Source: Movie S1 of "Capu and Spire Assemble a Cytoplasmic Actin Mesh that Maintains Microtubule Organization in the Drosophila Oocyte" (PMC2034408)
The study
The authors examine how the actin regulators Cappuccino, Spire and Profilin (Chickadee) relate to actin, microtubules and cytoplasmic movement in the Drosophila oocyte during mid-oogenesis. They use mutants, GFP-tagged transgenes and drugs, in living and fixed egg chambers.

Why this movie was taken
It is the wild-type reference for a companion movie of mutant egg chambers filmed the same way. It shows one living stage 9 wild-type egg chamber expressing Tau-GFP. Green is Tau-GFP, which labels microtubules; red is yolk autofluorescence, used to follow the cytoplasm. Single panel; posterior is to the right, so the yolk-containing oocyte is on the right and the nurse cells are on the left. One image every 30 s for 900 s (31 frames). No clock or scale bar is visible in the frames supplied, and the pixel size is not given.

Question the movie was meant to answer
How do the microtubules and the surrounding cytoplasm of a wild-type stage 9 oocyte behave over 15 minutes, and does their arrangement change?

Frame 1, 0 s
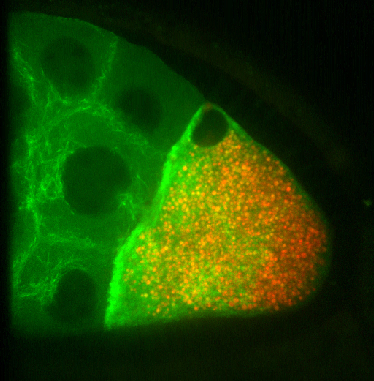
The stage 9 oocyte is setting up its body axes, and its microtubules are polarised from anterior to posterior. Tau-GFP is strongest along the anterior cortex facing the nurse cells, extends along the lateral cortex, and fades toward the posterior pole. From other work, most microtubules grow from the anterior and lateral cortex, with only about 60% growing toward the posterior (PMC5643094). Dynein and kinesin-1 use them to place bicoid, gurken and oskar mRNAs. The oocyte nucleus, a round region free of yolk, already sits at an anterior corner, which marks the future dorsal side.

The nurse cells, which supply the oocyte through ring canals, have large nuclei that exclude Tau-GFP, with microtubules around them and along the cell borders. Yolk granules, taken up by endocytosis, pack the oocyte and will report cytoplasmic movement.

Kinesin-1 also drives streaming, normally slow (about 20 nm/s) and uncoordinated before stage 10B; loss of Cappuccino or Spire brings faster, coordinated flow early (PMC13648917), with microtubules swept into bundles near the cortex. This wild type tests whether the normal array holds. Inside the oocyte, Tau-GFP is mostly diffuse among the granules, but short wavy strands are visible in its ventral half and toward the posterior. No long parallel bundles are present; one frame cannot show motion.

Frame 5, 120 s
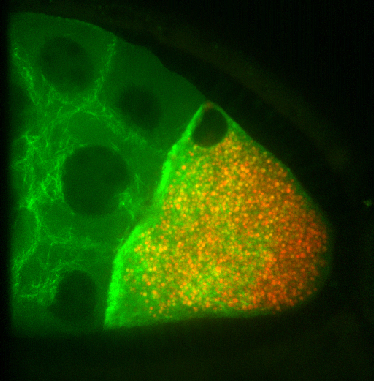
The oocyte keeps its cytoplasm almost in place over these two minutes, moving it by slow local creep rather than streaming. Most yolk granules shift by less than half their own width. Those near the anterior cortex, where it steps inward beside the large nurse cell, travel furthest, up to about one granule width, and neighbours there move together toward the cortex. This agreement fades with distance, so it is not an oocyte-wide current, although 30 s sampling would miss brief, fast runs. In other stage 9 oocytes, vesicles also move faster anteriorly than posteriorly (PMC5688094), as expected if motors work hardest where microtubules are densest.

The anterior-to-posterior Tau-GFP gradient persists, and no parallel bundles form along the cortex. The short strands in the ventral half bend and rearrange between images while their overall patch stays. In the nurse cells, fine strands beside the large nucleus change shape within a lasting network.

Kinesin-1 is probably hauling cargo over short distances, but something restrains the bulk fluid. A cytoplasmic actin mesh that depends on Cappuccino and Spire is a plausible brake; actin is unlabelled here, so this movie cannot test it.

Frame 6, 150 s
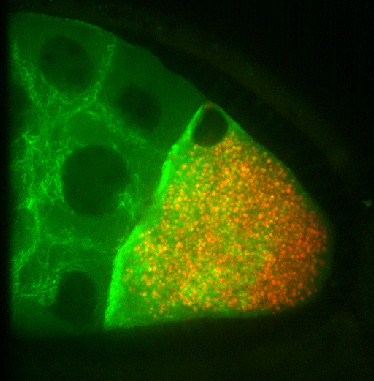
The oocyte keeps holding its cytoplasm in place for another 30 s. Whole small groups of yolk granules now serve as evidence: a cluster in mid-oocyte, a row just inside the anterior cortex and a pair nearer the ventral side keep almost the same spacing and position. A typical granule moves only about a tenth of its own width, and the pattern of even the small granules is nearly unchanged. Streaming would shear such groups apart or carry them along together.

This suggests cytoplasm that resists flow while allowing small, slow movements, as a mesh might, although high viscosity or weak motor drive would look similar.

The microtubule array keeps its anterior enrichment and posterior fade. The short Tau-GFP strands in the ventral half stay distinct and alter slightly in shape, as expected if individual microtubules bend or turn over inside an array whose layout holds. In the nurse cells, fine microtubule strands shift again around a stable network.

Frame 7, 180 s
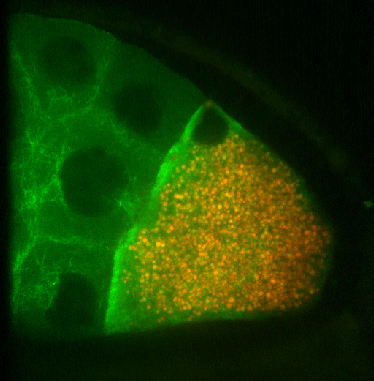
The oocyte cannot be read at this time point. The image stored at 180 s is an exact copy of one that belongs elsewhere in the recording, so it says nothing about what the cell did between 150 and 180 s. The abrupt change in nurse-cell nuclei, borders, yolk pattern and Tau-GFP brightness is a break in the sequence, not a movement of the egg chamber, a loss of microtubules or a burst of flow.

What is known therefore stands as it was at 150 s: a polarised microtubule array, cytoplasm creeping without streaming, and the oocyte nucleus at its anterior-dorsal corner.

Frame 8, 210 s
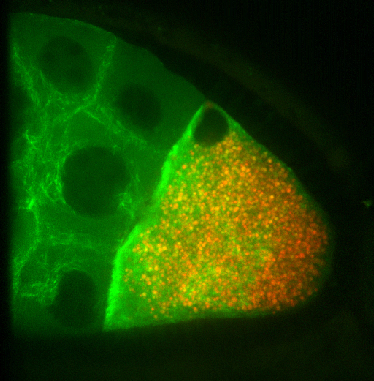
The oocyte continues without streaming, and its granules can be followed directly from 150 to 210 s. Over this minute the yolk pattern stays recognisable, with a typical granule moving about a fifth of its own width; the groups inside the ventral half of the anterior cortex and in mid-oocyte keep their spacing. Cytoplasmic movement is therefore as slow as before, with no aligned files or swirls.

The oocyte's microtubules keep their arrangement. Tau-GFP remains bright along the anterior cortex and in the patch of fine strands in the ventral half, fades toward the posterior, and forms no parallel bundles along the cortex. The oocyte nucleus keeps its anterior corner.

The nurse cells show the clearer change: a strand near the border dorsal to the large nucleus straightens into a distinct line leading toward the oocyte side, while the network around it lasts. Bending or sliding of microtubules could do this. In other egg chambers, nurse-cell microtubules glide actively, driven by cortical dynein (PMC8896832).

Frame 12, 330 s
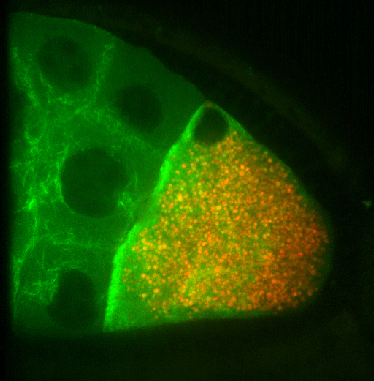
The oocyte still moves its cytoplasm only by slow creep, but the fine microtubule strands in its interior begin to fade. Between 210 and 330 s, Tau-GFP among the yolk granules falls by about 7 to 10%, and the wavy strands in the ventral half and toward the posterior lose contrast. The nurse-cell network does not dim over the same two minutes, so simple bleaching, which should affect both, is a poor explanation. The oocyte may be losing some interior microtubules, or its strand-rich layer may be drifting out of the optical section; the movie cannot separate these.

A bright yolk granule just inside the anterior cortex, the cluster beside the ventral half of that cortex and a short chain in mid-oocyte keep their places and spacing. The anterior cortical enrichment lasts, and no cortical bundles form.

Nurse-cell microtubules keep remodelling: the strand along the dorsal border frays, while a loop becomes clear beside the dorsal-anterior network. Sliding, bending or turnover is probable within a network whose overall layout lasts, though some of the blurring may be drift in depth.

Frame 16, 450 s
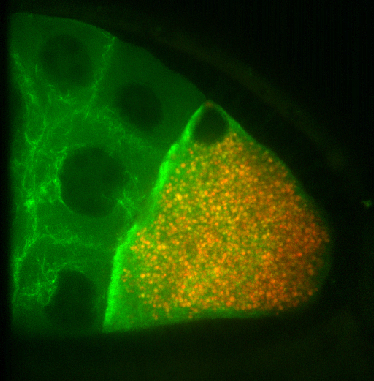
The oocyte still is not streaming after seven and a half minutes, and its interior microtubule strands fade further. Tau-GFP among the ventral granules drops by about another 8%, against about 4% in the nurse-cell network, and the wavy strands are now hard to see; no parallel bundles replace them. Local microtubule loss or drift in depth remain the main explanations. The anterior-rich cortical array persists.

The bright yolk granule just inside the anterior cortex and the cluster beside the ventral half of that cortex remain recognisable. Across the oocyte, however, the yolk pattern changes fastest near the anterior cortex and slowest in the deeper and posterior cytoplasm. Movement therefore follows the microtubule-rich side of the cell, as expected if microtubule motors drive it.

Nurse-cell microtubules remodel on the same timescale: the frayed dorsal strand is now a thinner, sharper line, strands between the large nucleus and the oocyte fan out from a bright focus at the nuclear edge, and a fine line crosses the nuclear outline there. Some of this is probably drift, because that nucleus's outline also blurs.

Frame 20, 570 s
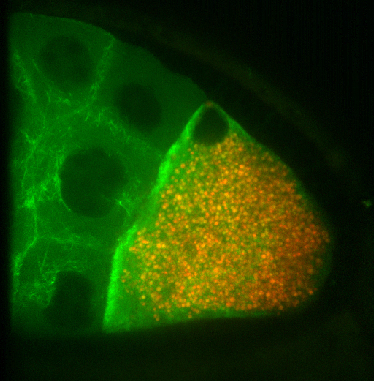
The oocyte is still holding back bulk flow after nine and a half minutes, and its granules are moving less than at the start: a typical granule shifts about 0.7 of the distance it covered in the first two minutes. The cluster beside the ventral half of the anterior cortex and the chain in mid-oocyte keep their positions, and change is still greatest near the anterior cortex. A Tau-GFP-rich wedge at the anterior-ventral corner stays poor in yolk. Streaming would probably mix granules into it. Dense microtubules may exclude them, or yolk may simply enter elsewhere, through membrane facing the follicle cells.

The oocyte nucleus keeps its anterior-dorsal corner, and no cortical bundles form. The anterior Tau-GFP band, oocyte interior and nurse cells now all dim by a few per cent, so bleaching or drift could account for this part of the loss.

Nurse-cell microtubules remodel more visibly. The fan between the large nucleus and the oocyte narrows around the focus at the nuclear edge, and the fine line crossing the nuclear outline remains. Bending or bundling could narrow the fan; the line may lie in a nuclear fold or just above it.

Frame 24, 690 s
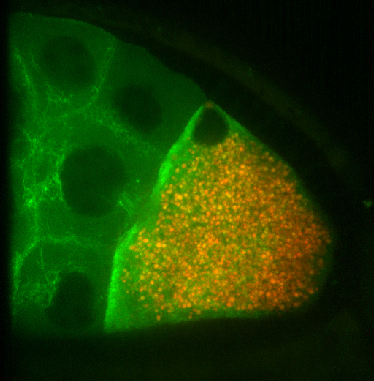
The oocyte still keeps its cytoplasm from streaming after eleven and a half minutes. The cluster beside the ventral half of the anterior cortex, including a bright adjacent pair, stays in place through every image, and the yolk-poor anterior-ventral wedge stays open. Granules elsewhere hold their pattern even better than before, so the slow creep is weakening rather than building toward flow. Slow, short-range transport against resistance to flow would explain this; the waning could reflect fewer interior microtubules or a less active cell under repeated imaging.

The anterior-to-posterior microtubule gradient keeps its shape and no cortical bundles appear. Dimming now affects the nurse cells at least as much as the oocyte interior, which fits bleaching or drift in depth.

Nurse-cell microtubules remain the more visibly dynamic set. Strands between the large nucleus and the oocyte splay out again around the same bright focus at the nuclear edge, which persists, and the fine line crossing the nuclear outline is fainter but still present. A lasting anchoring or crossing point with mobile strands is one reading. The dorsal border strand tightens into a smoother line. Bending or sliding within a lasting network is likely, with some contribution from drift in depth.

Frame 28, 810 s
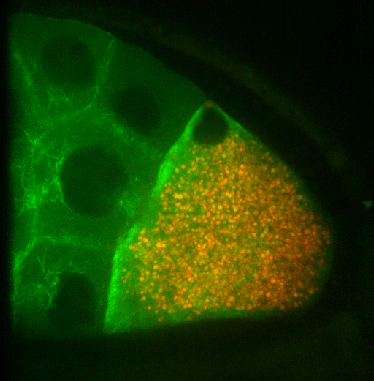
The oocyte still restrains bulk flow after thirteen and a half minutes, and the ventral cortex now adds evidence. Isolated yolk granules in the microtubule-containing rim there keep their places to within about one granule width, as do the adjacent pair near the anterior cortex and a loose mid-oocyte cluster. In oocytes that stream early, microtubules bundle near the cortex and the yolk there is swept along; here the cortical granules stay put and no bundles form. A typical granule now moves only about half as far in two minutes as at the start. What movement remains is still greatest near the anterior cortex.

The anterior Tau-GFP band and posterior fade persist, and Tau-GFP barely dims in either oocyte or nurse cells. Steady bleaching would have continued, so the earlier losses probably include drift in depth, microtubule change, or both.

Nurse-cell microtubules keep remodelling within a stable layout. Strands around the focus beside the large nucleus soften into a tuft, the ventral border strand draws into a thinner continuous line, and the line curving away from the dorsal border becomes clearer. Bending, sliding or turnover could each contribute, as could slight drift in depth.

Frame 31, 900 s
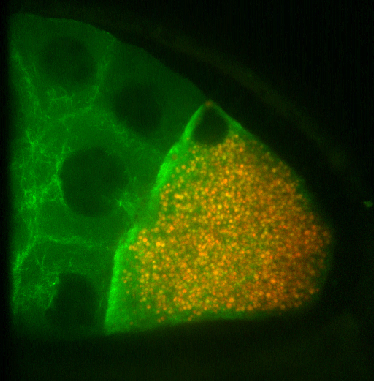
The oocyte reaches the end of the movie without streaming or bundling its microtubules, after 15 minutes. The adjacent granule pair near the anterior cortex, a mid-oocyte cluster and the yolk at the ventral rim all hold position, and other granules move very little. A yolk-like spot within the dorsal half of the anterior Tau-GFP band, present at constant brightness throughout, is easier to see now that the surrounding Tau-GFP is dimmer. It has not moved measurably in 15 minutes, a further sign of still cytoplasm at the anterior cortex.

The anterior enrichment and posterior fade persist. The fine interior strands seen at the start have not returned, so the large-scale layout is stable but its interior texture is not. Rapid turnover of individual microtubules could be hidden within it.

In the nurse cells, the focus beside the large nucleus persists and the ventral border strand stays distinct. The dorsal strand fades as nearby nuclear outlines blur, so drift probably contributes.

Wild-type cytoplasm thus permits slow local movement while resisting bulk flow. Cappuccino- and Spire-dependent actin remains a plausible restraint, which only the mutant comparison can address.

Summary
The stage 9 oocyte holds a polarised microtubule array within cytoplasm that resists bulk flow. From 0 to 900 s, Tau-GFP stays enriched along the anterior cortex and low toward the posterior, and the nucleus keeps its anterior-dorsal corner. Yolk granules creep, typically by less than half their own width in two minutes. The creep is largest near the anterior cortex, where neighbours move together by up to about one granule width over the first two minutes, and it falls to about half by 690 to 810 s. This fits slow, short-range motor-driven movement through resistant cytoplasm; an actin mesh is a plausible restraint, but actin is unlabelled.

The interior is less constant than the overall layout. Short wavy Tau-GFP strands in the ventral half and toward the posterior fade between about 210 and 450 s, when the nurse-cell network barely dims, and do not return. Nurse cells dim later, mainly from 510 to 690 s. Microtubule loss or drift in depth could explain the oocyte's early change better than bleaching alone. Nurse-cell microtubules splay, gather and fade within a lasting layout throughout. The image stored at 180 s is an exact copy of the 900 s image and is not evidence for its time.

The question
The wild-type oocyte keeps its large-scale microtubule arrangement for 15 minutes and shows no sustained streaming. The movie answers this clearly for the overall array and for bulk flow at 30 s sampling. The 0, 330, 690 and 900 s frames show the lasting anterior enrichment without parallel cortical bundles, and granule groups can be followed through 150, 210 and 450 s and beyond. In the companion movie of spire mutants, yolk moves by a granule width or more every 30 s and microtubules form sweeping arrays, whereas wild-type granules move about a tenth of their width in that time. Slow, uncoordinated movement is normal at this stage (PMC13648917). Brief, fast runs could be missed, individual microtubules are unresolved, and turnover remains open. This movie alone does not test Cappuccino, Spire or Profilin.

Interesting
1. Granule creep wanes while the oocyte's interior strands fade. Fewer microtubules could mean less motor drive, but drift in depth or an effect of imaging could cause both. I am confident that both change and unsure of a link. Fast z-stacks of tubulin and yolk, with a lightly imaged control, would test it.

2. Microtubules beside the large nurse-cell nucleus splay and gather around a bright focus that persists throughout. In other egg chambers, dynein glides nurse-cell microtubules and carries some through ring canals (PMC8896832). I am moderately sure of the remodelling and unsure of its role; a ring-canal marker and dynein inhibition would help.

3. The anterior-ventral oocyte keeps a Tau-GFP-rich, yolk-poor wedge throughout. Dense microtubules may exclude granules, or yolk may enter elsewhere. Local microtubule depolymerisation and pulse-labelled yolk uptake would separate these ideas.

4. A small autofluorescent spot persists at the oocyte's dorsal-anterior tip, beyond the nucleus. It could be trapped yolk, local uptake, or material in an adjoining follicle cell. Yolk-protein and membrane markers, imaged in depth, would identify it.

